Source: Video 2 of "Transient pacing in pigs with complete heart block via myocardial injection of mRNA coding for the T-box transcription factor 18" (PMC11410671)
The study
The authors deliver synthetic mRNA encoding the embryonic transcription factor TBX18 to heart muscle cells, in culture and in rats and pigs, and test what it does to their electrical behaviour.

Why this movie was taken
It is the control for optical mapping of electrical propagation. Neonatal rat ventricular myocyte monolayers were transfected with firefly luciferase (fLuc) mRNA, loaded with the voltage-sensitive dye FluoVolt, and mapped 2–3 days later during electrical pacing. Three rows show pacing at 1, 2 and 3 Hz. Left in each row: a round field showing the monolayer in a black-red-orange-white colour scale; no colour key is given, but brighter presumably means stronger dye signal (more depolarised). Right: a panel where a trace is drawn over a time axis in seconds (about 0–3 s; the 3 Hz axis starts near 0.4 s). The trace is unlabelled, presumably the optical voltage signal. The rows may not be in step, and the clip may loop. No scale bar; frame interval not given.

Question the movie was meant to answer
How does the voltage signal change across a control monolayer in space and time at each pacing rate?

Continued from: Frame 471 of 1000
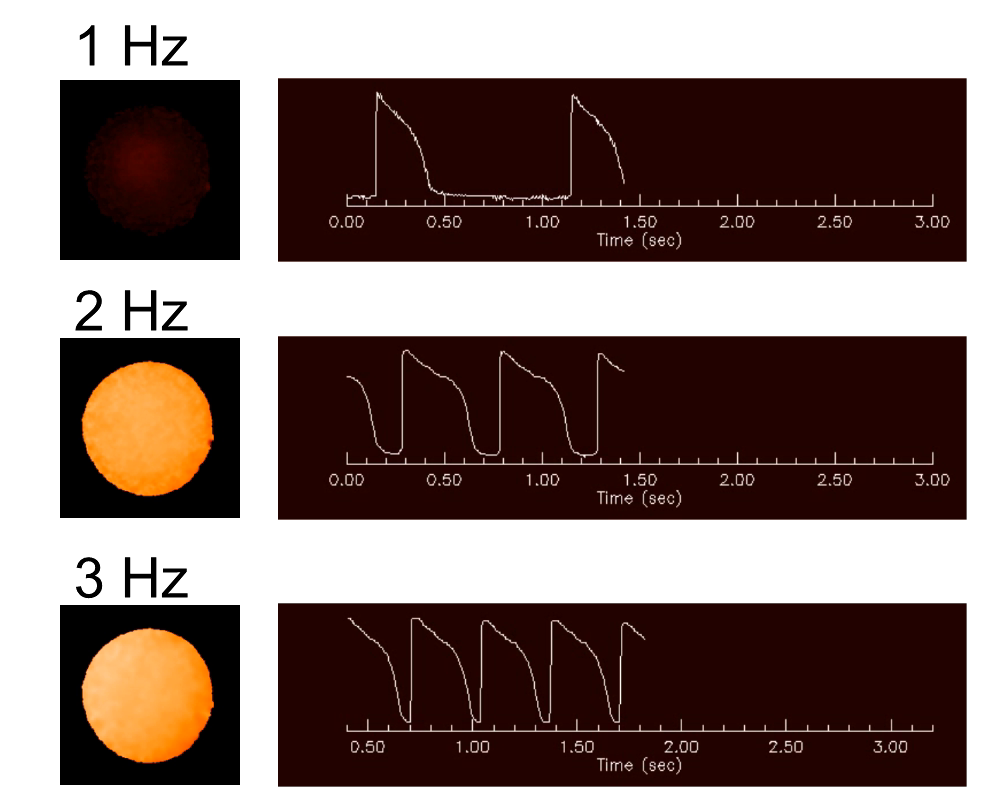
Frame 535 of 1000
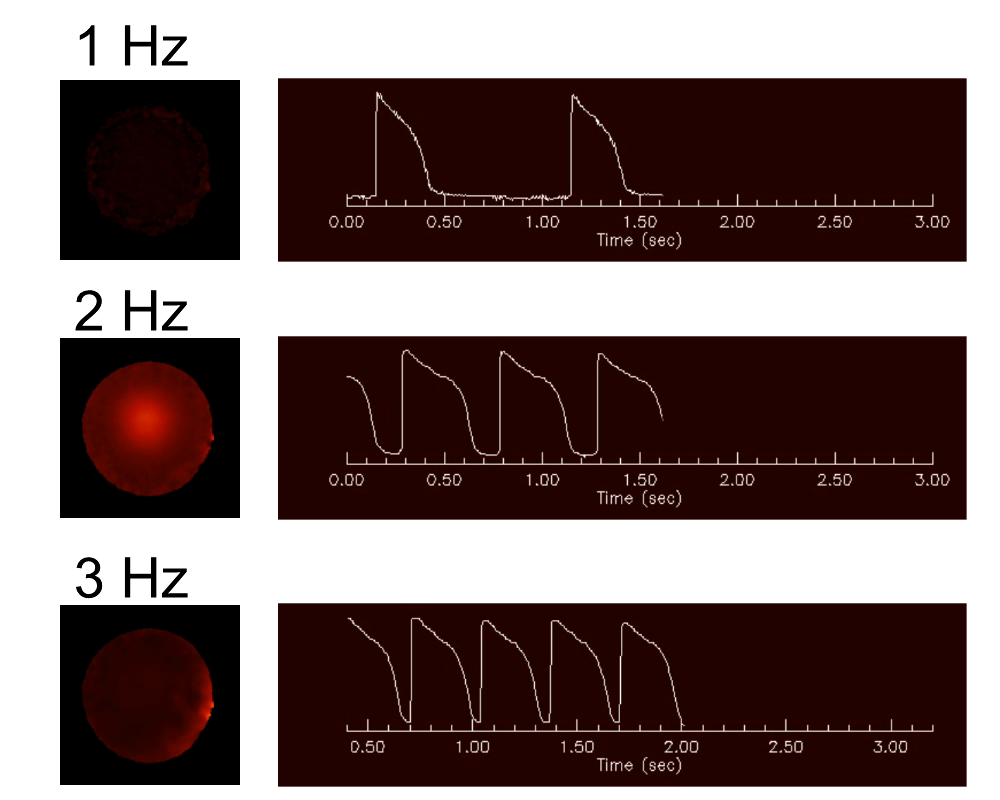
The 3 Hz myocytes complete another recovery and are at once recruited into the next beat. The central patch is still faintly depolarised about 35 ms before this frame. Now it is quiet and the trace has just reached its floor, yet a patch at the paced margin is already firing. Those marginal cells began repolarising roughly 0.1 s earlier, so their sodium channels have had more time to recover than those in the centre. Whether this wave crosses is not yet shown.

This fourth 3 Hz action potential was short again: central durations now run about 276, 269, 275 and 267 ms, alternating at every beat although the stimulus is regular. That is slight alternans. In other work it can arise from steep recovery of the action potential after short rests, from refractory calcium release, or from both (PMC8539281); this voltage signal cannot separate them. The 2 Hz beats do not alternate.

At 2 Hz recovery also starts on the paced side, then closes in from the whole rim over about 0.13 s, leaving the centre partly depolarised. The smooth gradient suits well-coupled cells, because current through gap junctions blurs differences in action potential duration between neighbours.

The 1 Hz cells finish their second beat and stay flat for over 0.1 s, with no afterdepolarisation.

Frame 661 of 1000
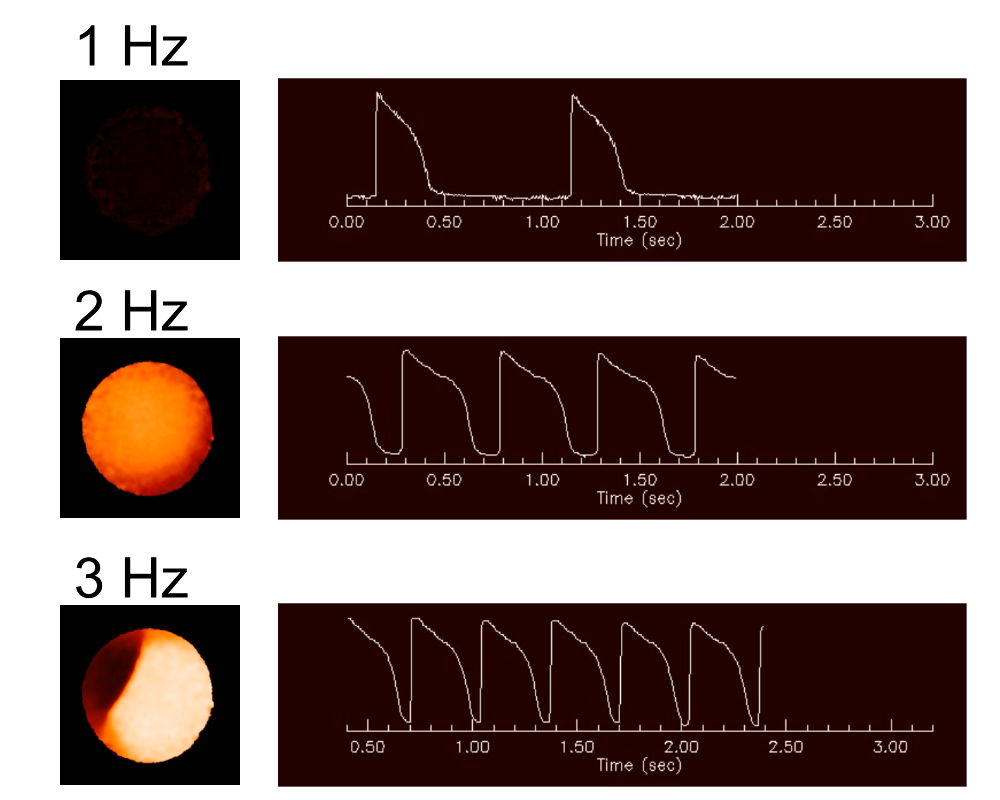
The 3 Hz myocytes pass two more tests of recovery. The wave left open last time crossed the sheet, with the far margin firing last. The cells then held their plateau and repolarised from the paced side and rim toward the centre. That patch was still faintly depolarised about 60 ms ago, yet the next front has already swept past it, after only about 30 ms at the trace floor. One-for-one capture continues at about 0.33 s, so enough sodium channels are probably available again almost as soon as the membrane repolarises. The front is unbroken but slower than at 2 Hz: through the central part of the sheet it needs about 30% more time for the same distance, as it did in earlier beats. Partly recovered sodium channels are a likely cause, though not measured here. The long-short alternation of the action potential also goes on.

At 2 Hz the sheet rested, fired on schedule in a wave from the same margin, and now begins repolarising there and along the adjoining rim, about 0.2 s after the upstroke.

The 1 Hz cells stay flat for over 0.5 s after their second beat, again without spontaneous firing.

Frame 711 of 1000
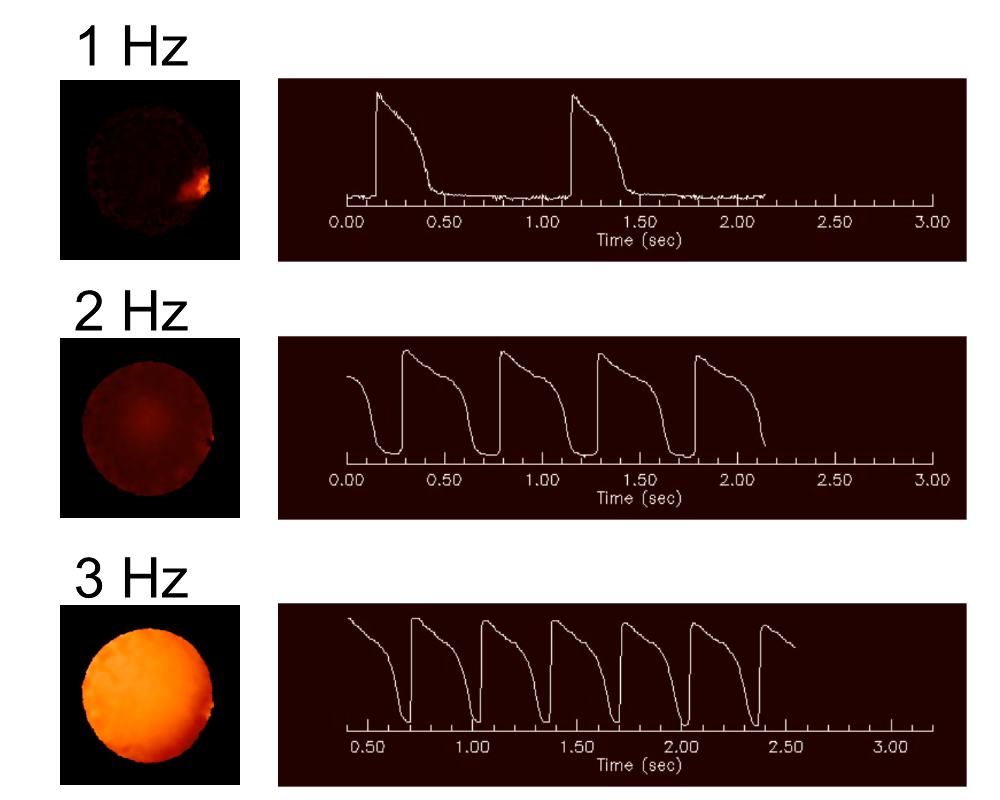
The 3 Hz myocytes complete the wave left unfinished last time: the remaining far-side cells fire within about 18 ms and the whole sheet enters an almost even plateau. The full crossing took about 50 ms, the same as earlier 3 Hz beats but clearly longer than the 38-39 ms at 2 Hz, so conduction is steadily slower at this rate rather than failing beat by beat. Around 0.15 s after the upstroke, cells at the paced margin lead the decline, probably as calcium current wanes, while the trace is still in its slow fall.

At 2 Hz the depolarised area shrinks smoothly from the rim onto the centre over more than 0.1 s, roughly three times the crossing time of a wave. This again favours longer central action potentials over activation delay. A faint signal persists in the centre, and the trace has not quite reached its floor.

At 1 Hz a small patch at the paced margin starts the third beat, about 1.0 s after the second. The roughly 0.7 s of quiet before it contained no spontaneous beat or visible upward drift.

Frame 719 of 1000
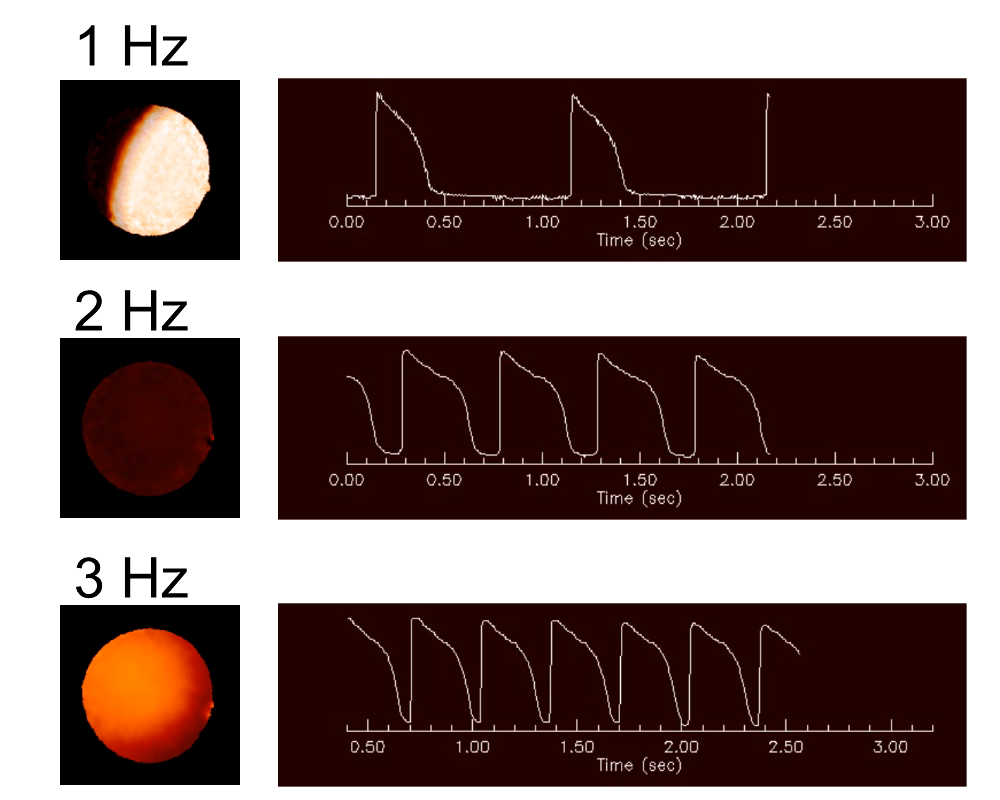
The 1 Hz myocytes carry their third paced beat from a small marginal patch across about three-quarters of the sheet in roughly 25 ms. The front fans out as it advances, changing from a bulging patch into a broad, gently curved edge. A flatter front has fewer resting cells ahead for each firing cell to charge through gap junctions, so propagation probably becomes easier away from the starting patch. The far side is still at rest, and no stretch of the front stalls. The trace jumps to almost the same height as in the first two beats, so excitation is reproducible. Its rise appears just before the front reaches the centre, but the trace is drawn roughly 10 ms ahead of the map, and its whole time course fits cells near the centre best.

At 2 Hz the last faint central signal fades and the trace nears its floor, as recovery becomes uniform. At 3 Hz the plateau wanes further, led by the paced margin and adjoining rim, about 0.2 s after the upstroke; steep final repolarisation has not begun at the recording site.

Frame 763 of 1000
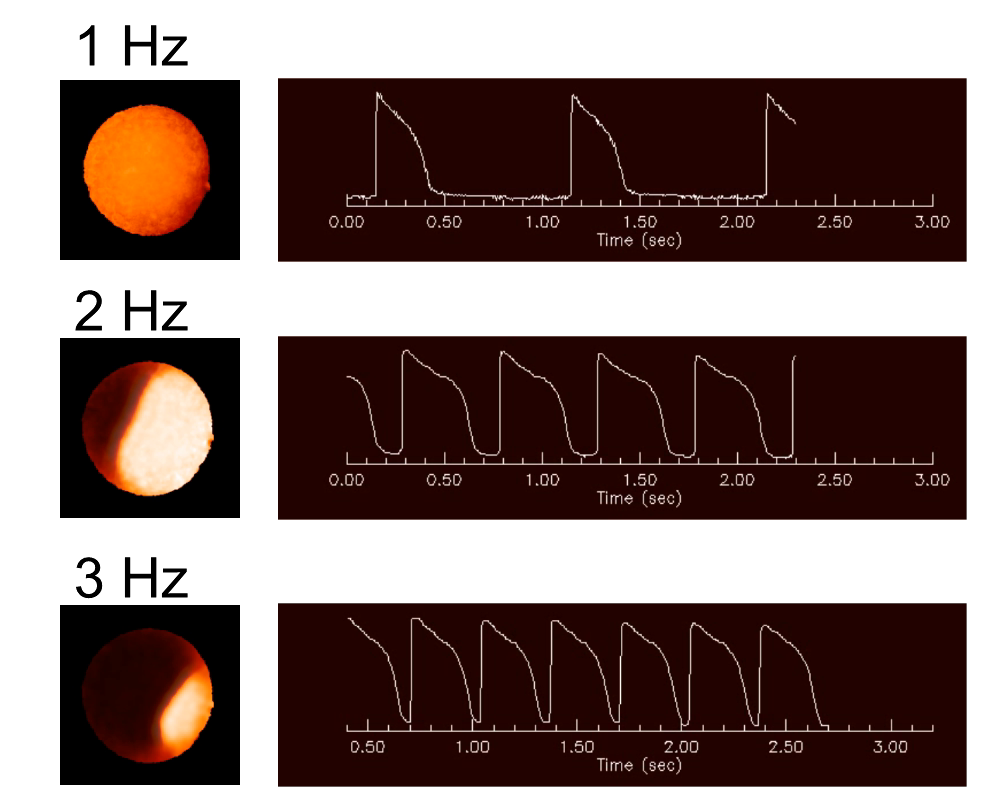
The 3 Hz myocytes go from plateau through full recovery to the next activation within about 0.14 s. Repolarisation again shrinks onto the off-centre patch. Cells at the paced margin repolarise about 0.11 s before they fire again, whereas that patch gets only about 0.07 s before a front can reach it, so the stimulus meets better-recovered sodium channels. The new front now covers roughly a fifth of the sheet, with the trace still at its floor; whether it crosses is not yet shown. The sixth action potential was short again, keeping the alternation in step.

The early 3 Hz patch and its 2 Hz counterpart are both longer along the margin than they are deep. The stimulus may recruit a strip of cells, or conduction may be faster along that axis, which qualifies my earlier point-source reading.

At 2 Hz, after about 0.1 s of uniform rest, the wave passes the centre on schedule, 0.50 s after the last upstroke.

At 1 Hz the third wave reached the far side, crossing the sheet in about 33 ms like the first two. The plateau then declines almost evenly, slightly ahead at the paced margin, as in previous beats.

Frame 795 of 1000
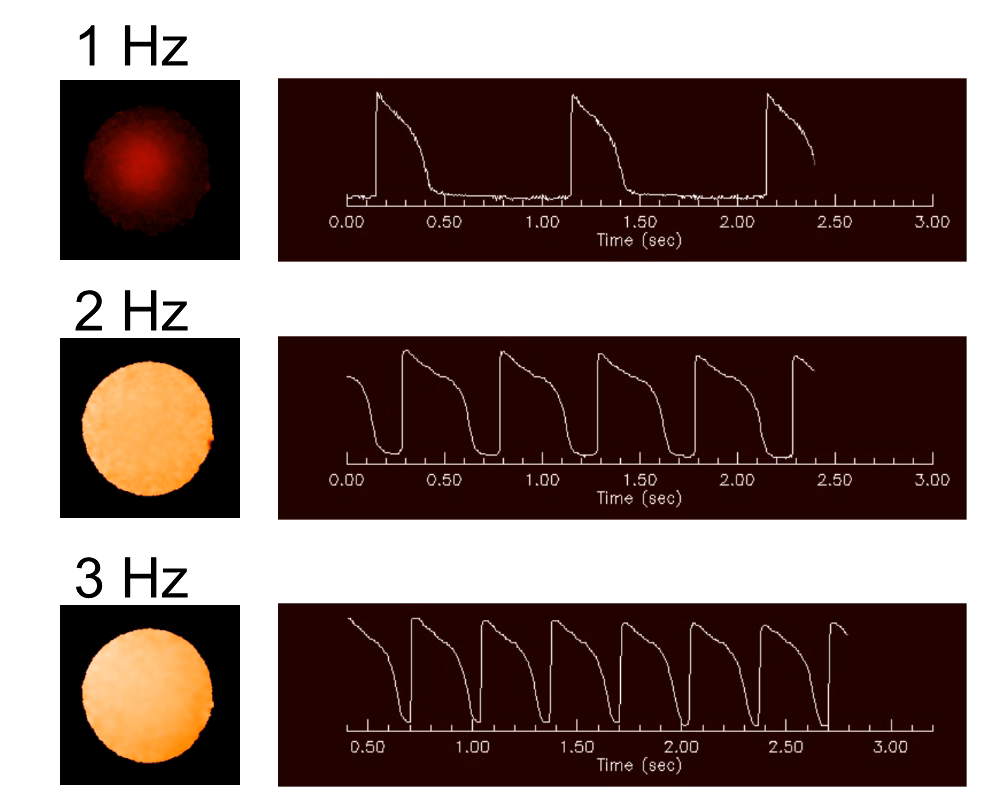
The 3 Hz myocytes carry the wave left open last time across the whole sheet, so capture holds for another beat, about 0.33 s after the last. The front passes the centre within roughly 18 ms and the last far-side cells fire about 40 ms after the marginal patch was seen. It stays continuous through the late-recovering region, again without block. At 2 Hz the remaining cells fire within about 15-20 ms. Both sheets then enter plateau; the paced margin begins to decline slightly first, more clearly at 3 Hz.

The 1 Hz sheet repolarises for the third time in the same order, paced margin, then rim, then centre, which further supports a stable regional difference in action potential duration. The centre looks nearly recovered, yet it still holds between a third and a half of its signal, in the trace and in the map, because the scale renders the lower half of the range dark. My earlier estimates, by eye, of rest before the next beat may therefore be too long.

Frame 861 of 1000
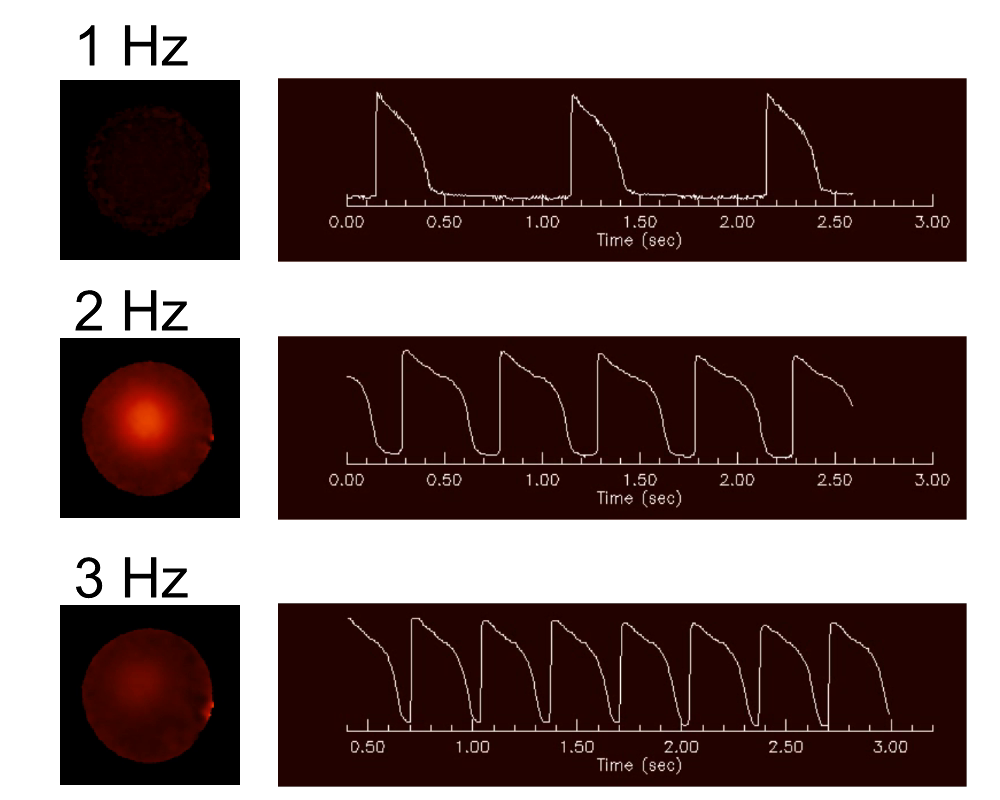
The 2 Hz and 3 Hz myocytes now offer a direct test of rate-dependent shortening, because the two sheets fired at nearly the same point in the clip. About 0.28 s after its upstroke, the 3 Hz sheet has only a faint depolarised patch near the centre and the trace is close to its floor. At 2 Hz, about 0.30 s after its upstroke, the centre is still clearly depolarised and the trace holds more than half its amplitude. The 3 Hz action potential is therefore shorter, which preserves some rest before the next stimulus, due in roughly 0.05 s. Incomplete recovery of calcium current and leftover potassium-channel activation could both contribute, but neither is measured here.

Both sheets again repolarise from the paced margin, then the rim, to the centre, so shortening leaves that regional order intact.

The 1 Hz cells complete their third recovery and stay flat for over 0.1 s, with no afterdepolarisation. Their shorter action potential still does not fit a simple rate trend.

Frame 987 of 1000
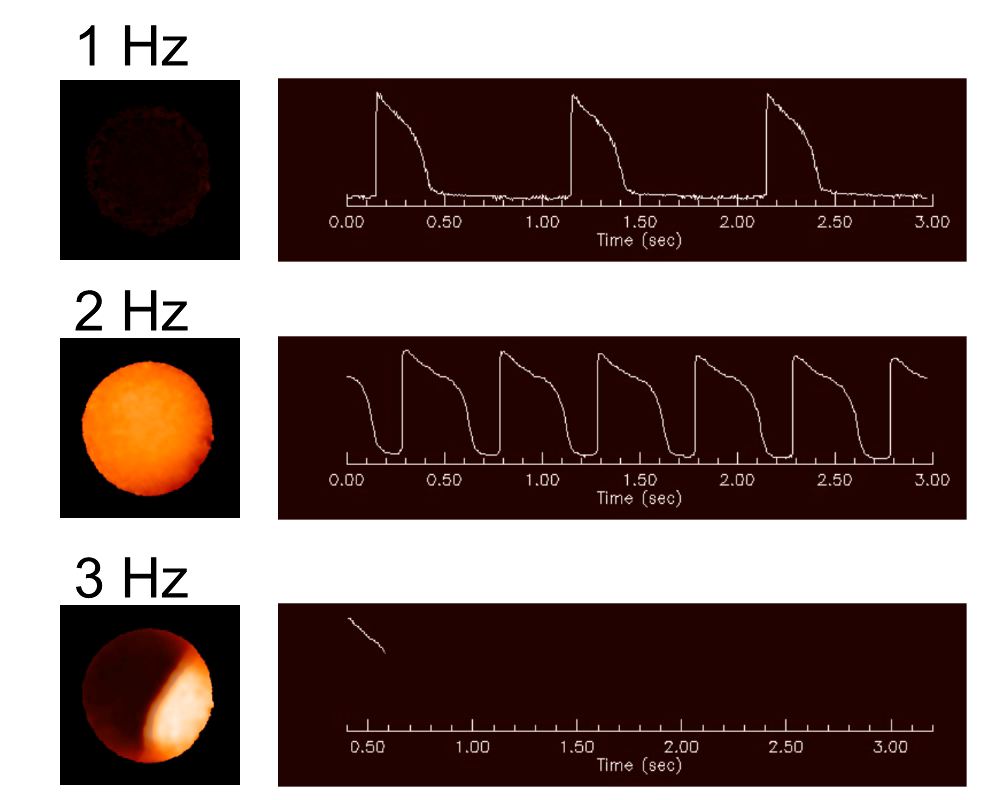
The 3 Hz myocytes fire on time again: the wave due after the last note crosses the whole sheet, and the cells then repolarise rim first and centre last. The central patch is still faintly depolarised about 60 ms before this frame, yet a new front already covers roughly a third of the sheet, about 0.33 s after the last. Whether it crosses is not shown. The 3 Hz trace has restarted and no longer matches the map, so its present plateau says nothing about these cells.

At 2 Hz the sheet returns to uniform rest, then fires from the same margin 0.50 s after its last upstroke. About 0.18 s later the paced margin leads the plateau decline.

The 1 Hz cells stay flat for about 0.5 s after their third beat, with no spontaneous firing. Overall, these control myocytes capture and conduct every completed beat at all three rates, probably because sodium channels recover in time and gap-junction coupling is ample.

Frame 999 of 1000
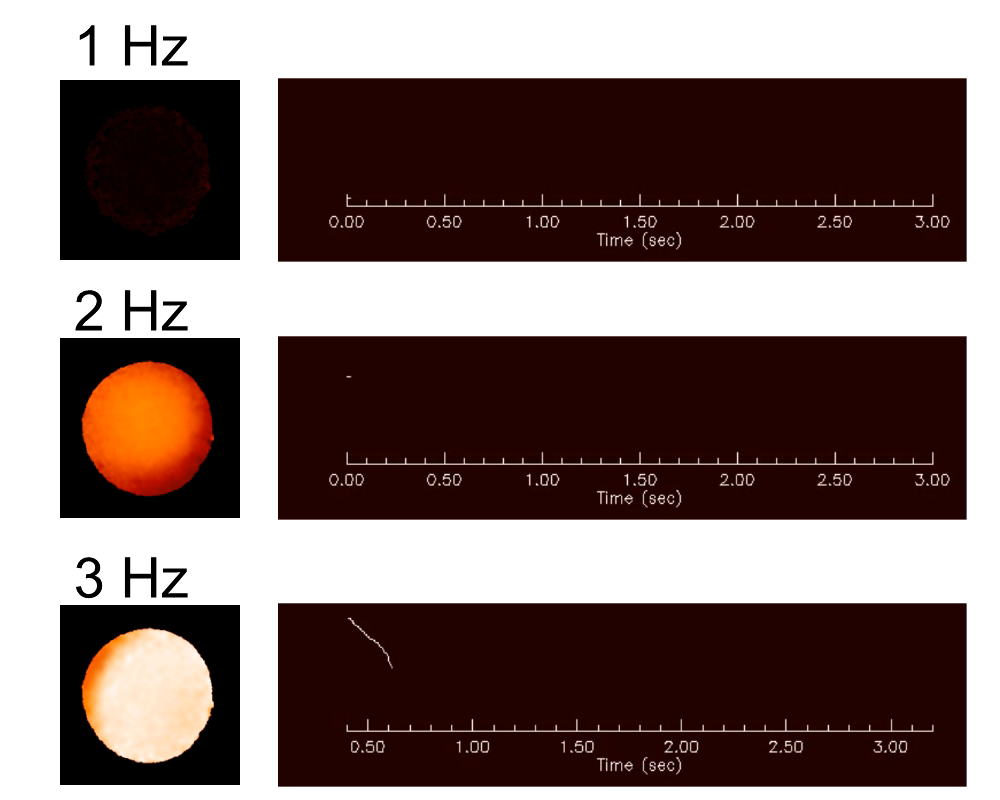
The 3 Hz myocytes pass this last visible wave almost to the far edge in about 35 ms, answering the open question: the late-recovering region again fires without visible block. The front stays continuous. As it closes on the far side, the rim brightens early but also reaches full signal late, so its rise is smeared, taking about 20 ms against 7 ms near the centre. That suits optical mixing or a slower upstroke at the edge better than excitation running ahead there. The final marginal cells are only partly depolarised, so their full upstroke is not shown.

At 2 Hz, the paced margin repolarises further and the adjoining rim follows while the centre holds its plateau, repeating the usual order. The 1 Hz cells remain quiet to the end of their 3 s recording, with no spontaneous beat. The 1 and 2 Hz traces have now restarted, but the 2 Hz map has not jumped back to its opening state, so it still shows the running beat.

Overall, this control captures every paced beat seen, conducts as one front from one margin and recovers centre-last. Conduction is slower at 3 Hz and action potentials there alternate slightly, so preserved gap-junction coupling and nearly, but not fully, recovered currents probably explain it.

